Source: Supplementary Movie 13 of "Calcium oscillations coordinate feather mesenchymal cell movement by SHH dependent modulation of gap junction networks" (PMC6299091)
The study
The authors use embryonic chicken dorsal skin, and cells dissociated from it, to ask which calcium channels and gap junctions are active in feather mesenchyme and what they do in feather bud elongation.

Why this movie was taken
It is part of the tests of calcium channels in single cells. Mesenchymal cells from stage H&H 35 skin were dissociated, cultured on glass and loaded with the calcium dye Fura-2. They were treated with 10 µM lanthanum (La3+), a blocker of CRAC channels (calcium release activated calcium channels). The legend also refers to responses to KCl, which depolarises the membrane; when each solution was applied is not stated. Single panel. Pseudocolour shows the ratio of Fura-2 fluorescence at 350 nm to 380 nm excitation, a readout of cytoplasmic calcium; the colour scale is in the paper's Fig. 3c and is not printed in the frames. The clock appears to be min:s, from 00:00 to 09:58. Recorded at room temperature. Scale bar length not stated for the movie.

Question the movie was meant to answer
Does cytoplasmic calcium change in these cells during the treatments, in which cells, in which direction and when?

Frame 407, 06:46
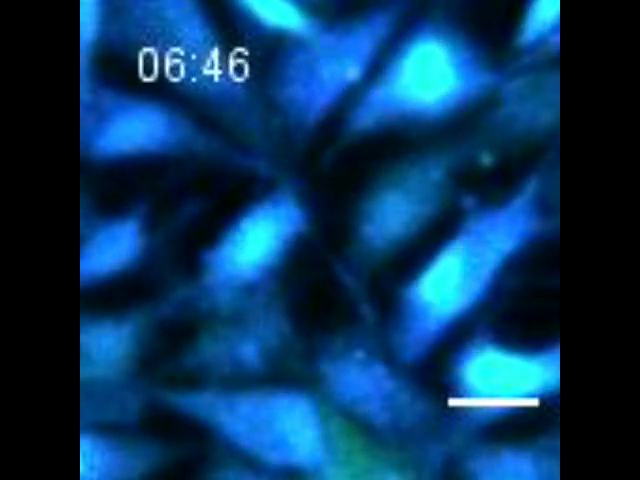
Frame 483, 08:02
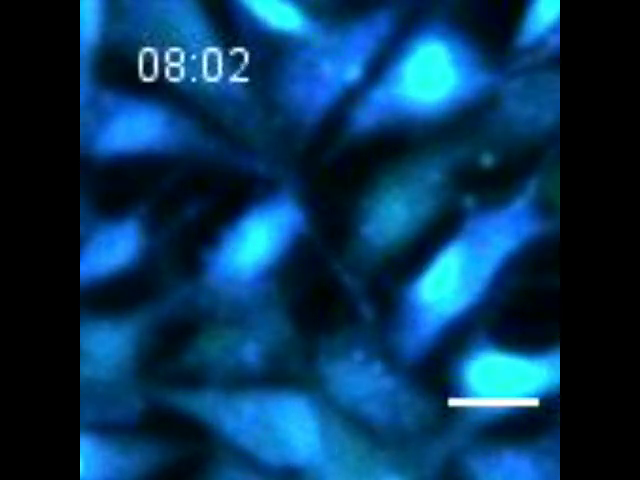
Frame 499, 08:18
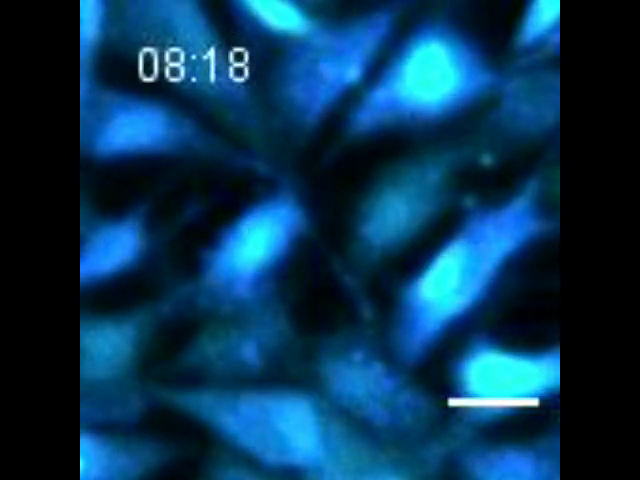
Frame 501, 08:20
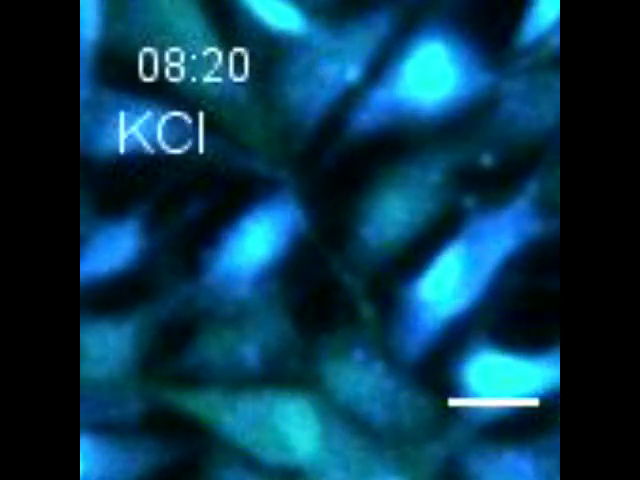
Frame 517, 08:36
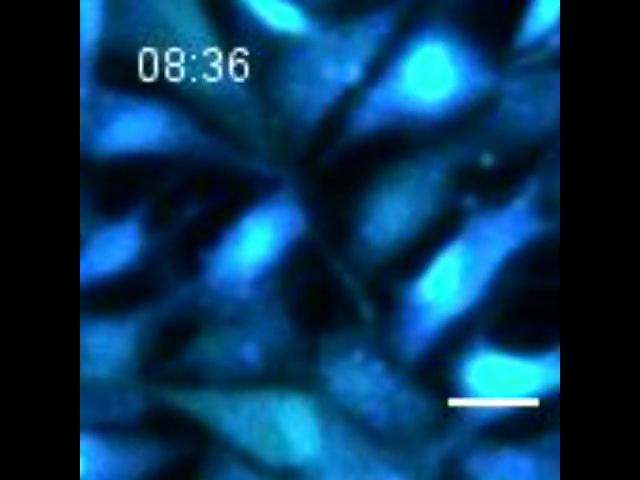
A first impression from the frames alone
A long calcium transient starts where one cell touches another and spreads along it alone. Seen: after minutes of quiet, the faint cell switches up at about 06:33, first at the end tucked against the triangular cell. The rise covers the visible cell within about 5 s, peaks near 06:50 and keeps about half its height at 08:02. The triangular cell shows only a slow creep. No treatment label is shown. Known: IP3-receptor release can spread regeneratively, and entry can sustain it. Inference: a contact-localised trigger, followed by store release held up by store-operated entry as La3+ unbinds. The lack of a matching rise next door suggests weak coupling to that neighbour at this moment, which matters in a study of gap junctions.

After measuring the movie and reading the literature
One cell's calcium wave, preceded by its neighbour
In one cultured chick skin cell, minutes after a calcium-channel blocker was removed, a calcium rise spread from its narrow neck through the visible cell in a few seconds and lasted over a minute, and the triangular cell beside it had made a small rise about eight seconds earlier; whether the two are linked is untested.

What cannot be tested comes first. There is one event in one cell, partly outside the frame, with no inhibitor, dye-transfer or no-La3+ repeat. Cause and coupling are therefore open.

The event itself is real. The faint cell's colour jumps by 24-30 hue degrees at 395-396 s against noise below 1 degree, peaks near 410-415 s, and keeps about a third of the change at 08:02. The image does not drift, defocus or jump. The rise begins in the narrow neck and reaches the lower frame edge about three seconds later. This holds when pixels near the triangular cell are left out (4.3 s per 100 px, interval 3.8-4.8). A KCl pulse that should be simultaneous gives a false gradient of up to 2.3 s per 100 px of opposite sign, so I trust the spread more than its speed, about 6-12 um/s.

Two claims fail. The cell is not alone: the triangular neighbour steps up slightly at 386-387 s, about eight seconds earlier, throughout the cell, and too early to be blur. The authors' trace of that neighbour shows the step at about 6.4 min. And the start is not tied to that contact: the neck lies between two cells, and the tip beyond it rises later.

Is it shared by the field? Of 16 cell ROIs, only the faint and triangular cells step strongly at 380-400 s; the mid-field cell is borderline and twelve show nothing clear. That weakens a field-wide trigger and leaves chance or a relay between these two. Chance is about one in twenty for the timing. Against a relay, the neighbour's step is tiny, and its far larger KCl rises were followed by a lasting rise in the faint cell in 0 of 2 pulses, though KCl acts on every cell. I prefer a spontaneous transient, with relay at about 12%.

Elsewhere, Movies 7 and 12 show abrupt unlabelled rises; 1 of 5 mapped sweeps clearly and none is shown to start at a contact. Movie 36 was only looked at.

The source paper reports spontaneous, uncoordinated, long-lasting fluctuations in these cells and plots the neighbour, not this cell. Its supplementary figure images could not be opened. The nearest paper opened, PMC5799360, describes one-sided, minutes-long, mostly single-cell waves in frog mesoderm. What remains new is one further case, plus an untested neighbour-first order. The next step is repeat recordings with and without La3+ and with gap-junction block, counting whether small neighbour steps precede large transients more often than chance.

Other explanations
1. Shared trigger (La3+ recovery or local flow); about 20%. For: the triangular cell steps at 386-387, the mid-field cell possibly at 392, the lower-left cell at 414 s. Against: only 2 of 16 ROIs step strongly at 380-400 s; solution exchange is fast (time constant 100 ms) and the La3+ label had gone more than 2 min before.

2. Relay from the triangular cell by gap junction or released messenger; about 12%. For: it leads by 8 s, lies against the starting neck, and these two are the only strong steppers. Against: tiny step; the borderline mid-field cell also leads; 0 of 2 KCl pulses, with far larger rises in the triangular cell, were followed by a lasting rise in the faint cell, which only flickered up by about 6-7 degrees. KCl depolarises every cell, so this is weak evidence against.

3. Contact itself as trigger, the first reader's version; about 6%. For: the neck touches cells. Against: it borders two cells, is also the thinnest part, and there is no contact-linked start in 5 mapped events elsewhere.

4. Focus, overlap or display artefact; about 4%. Against: checks.

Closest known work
PMC6299091 (source, passages read): same cells and kind of event, spontaneous long-lasting single-cell fluctuations. Differs: no subcellular spread or neighbour timing in what I read.

PMC5799360 (opened at passages), nearest in form: Xenopus leading-edge mesoderm; 76% of 59 transients are wave-like, begin at the periphery of one side and cross the cell, most last 180-210 s, almost all in single cells. Left as new: the same form in one dissociated chick feather-mesenchyme cell after La3+, and one neighbour stepping 8 s earlier.

PMC11161087 (gap junctions in feather patterning) and PMC5640625 (astrocyte waves): search openings only, not opened; leads for the relay idea.

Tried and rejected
- Drift, focus, duplicate or spliced frames: rejected.
- Blur as the cause of the neighbour's step: rejected by timing and flatness.
- Ordered wave inside the triangular cell towards the contact: none; block onsets 385.5-388 s.
- Sideways onset gradient at the shared edge as proof of contact start: not accepted, mixed pixels; the spread was re-measured without them.
- Field-wide recovery as main cause: weakened, 2 of 16 ROIs strong. My first draft counted the mid-field cell as a firm step; it is borderline.
- My first hue ROI for Fig. 3c was misplaced, then corrected.
- Events from scale bar, clock and KCl were not counted.

